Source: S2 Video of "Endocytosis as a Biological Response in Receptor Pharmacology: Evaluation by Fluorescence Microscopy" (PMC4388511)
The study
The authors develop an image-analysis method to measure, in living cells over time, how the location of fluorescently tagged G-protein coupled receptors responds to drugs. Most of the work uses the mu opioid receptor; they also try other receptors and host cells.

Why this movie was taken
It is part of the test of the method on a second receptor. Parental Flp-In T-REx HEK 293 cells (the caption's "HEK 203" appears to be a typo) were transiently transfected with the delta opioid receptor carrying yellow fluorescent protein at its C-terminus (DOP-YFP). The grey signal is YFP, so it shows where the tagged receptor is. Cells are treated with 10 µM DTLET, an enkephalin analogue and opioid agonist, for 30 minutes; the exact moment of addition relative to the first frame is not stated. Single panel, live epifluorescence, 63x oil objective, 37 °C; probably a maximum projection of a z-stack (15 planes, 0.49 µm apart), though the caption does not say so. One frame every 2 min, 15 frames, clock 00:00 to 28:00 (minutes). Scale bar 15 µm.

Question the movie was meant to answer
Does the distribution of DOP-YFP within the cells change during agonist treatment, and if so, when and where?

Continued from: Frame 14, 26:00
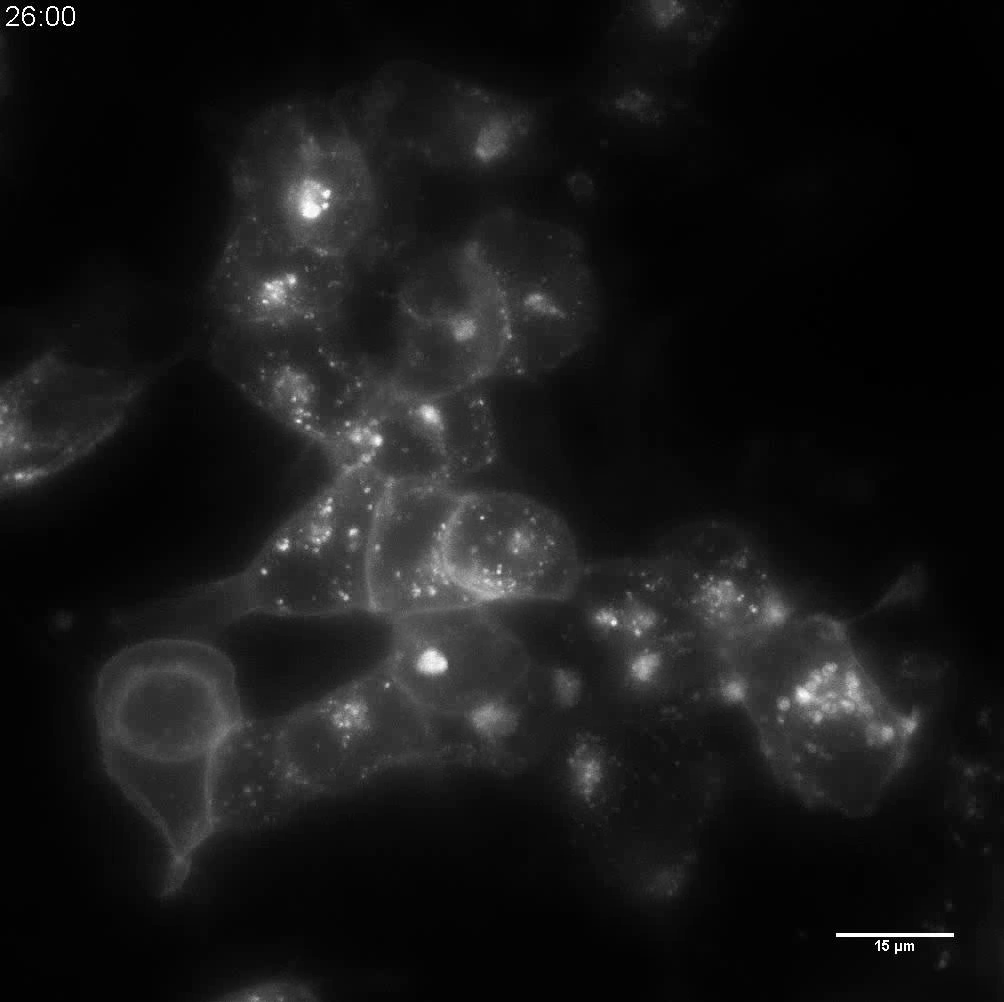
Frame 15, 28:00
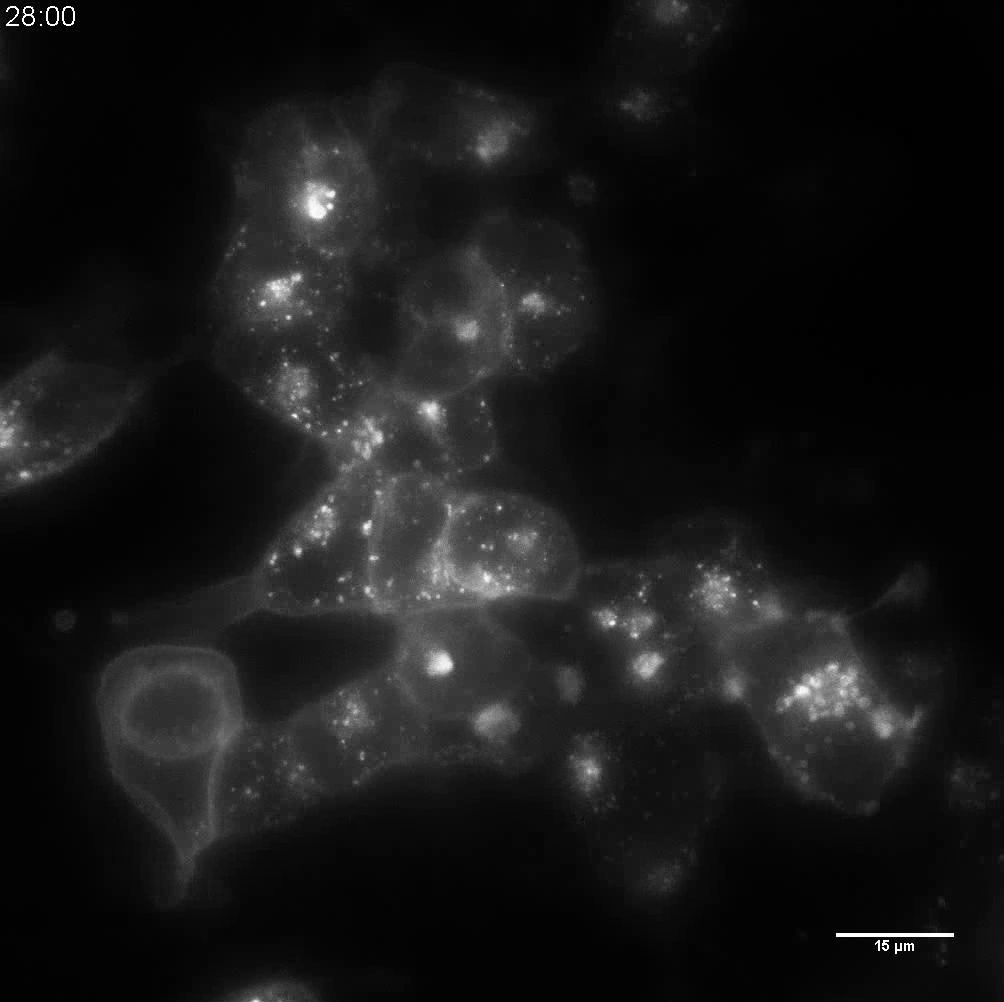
Endosomes now crowd the central-row contacts, but these contacts still hold receptor. The contact between the elongated cell and its neighbour becomes studded with bright puncta, while the membrane line between them stays about as strong as at 26:00. The oval cell's curved border becomes patchy along its lower half, where many puncta overlap it, but it too remains visible. Endosomes probably lie on or just beneath these membranes. Whether they formed there or were carried in cannot be told at 2 min per frame, so transfer out of the contact is likely but not shown.

Elsewhere the response looks close to steady. The rightmost cell keeps its packed cluster of large bodies, still brightening, and the bodies where the wedge-shaped cell meets its neighbour rearrange without dispersing.

The ring-bearing cell ends with no clear puncta around its nucleus and only a few dots at its tapered end; the round cell with the large clump also ends with few. Over 28 minutes, DOP-YFP has moved from surface to vesicles in most cells, visibly from about 06:00 and at different speeds. That fits agonist-driven endocytosis, though without an untreated control this movie cannot prove DTLET caused it, or show whether receptor is degraded.

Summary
HEK 293 cells make the delta opioid receptor in the ER and Golgi and display it at the plasma membrane. In other work, agonist-bound receptor is phosphorylated by GRKs, binds arrestin and enters clathrin-coated pits, then endosomes, from which it is degraded in lysosomes or recycled, depending on the agonist (PMC7244497). Here, DOP-YFP begins mostly in smooth outlines and bright cell-cell contacts, although several cells already hold clumps or puncta. Some cells change shape by 02:00, alongside a shift of the whole field. Faint puncta appear by about 06:00, multiply mainly between 08:00 and 16:00, then level off at nearly three times the starting number, so uptake probably outpaces return. From 16:00 endosomes mainly enlarge, brighten and often cluster near the nucleus, probably through fusion and dynein-driven transport, while many outlines fade. Central-row contacts gain adjoining puncta but still hold receptor at 28:00. The ring-bearing cell and the round cell with the large clump form few puncta. Most cells therefore shift receptor from surface to vesicles, at different speeds and incompletely.

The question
Yes: DOP-YFP distribution changes in most expressing cells. Receptor is mainly at the surface at 00:00, first new puncta appear around 06:00, vesicles are widespread by 14:00, and large clusters with weakened outlines are present at 22:00 and 28:00. The change runs from the cell edge to scattered puncta, then often to juxtanuclear clusters; the rightmost cell shows this best, its left rim fading almost to background by 18:00 as puncta build up inside.

The movie answers whether and where clearly, but when only partly, because the time of drug addition is unknown. It cannot show that DTLET is the cause without an untreated control. In the study's companion movie of the mu receptor, puncta stay nearly constant for 15 minutes with morphine but rise more than threefold with DAMGO, so imaging alone does not make puncta appear; that is a different receptor, so the support is indirect. Focus and shape changes may exaggerate some surface loss, but cannot easily explain the sustained rise in puncta.

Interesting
Cells that hardly respond. The ring-bearing cell keeps its outline and forms no clear puncta around its nucleus, only a few dots at its tapered end after 20:00; the round cell with the large clump also gains few. Internally retained or excess receptor may mask uptake, or endocytic machinery may be limiting. The scarcity of puncta is fairly certain; the cause is not. Surface-only antibody feeding, an ER marker and extra arrestin would separate these.

Receptor held at contacts. The central-row contacts keep much of their signal to 28:00, while other outlines fade by 18:00-22:00. Junctions may restrict agonist access or endocytosis, or two stacked membranes may simply look brighter. I am fairly sure of the retention, unsure of the mechanism. Fluorescent agonist, a membrane dye and sparse plating would test it.

Unusually large endosomes. The rightmost cell forms ring-like bodies, clear by 16:00, then a packed cluster by 28:00. Endosomes may be fusing and moving receptor into internal vesicles. Enlargement or tight clustering is likely; inward sorting is a guess. Rab5, Rab7 and LAMP1 markers with super-resolution or electron microscopy would help.

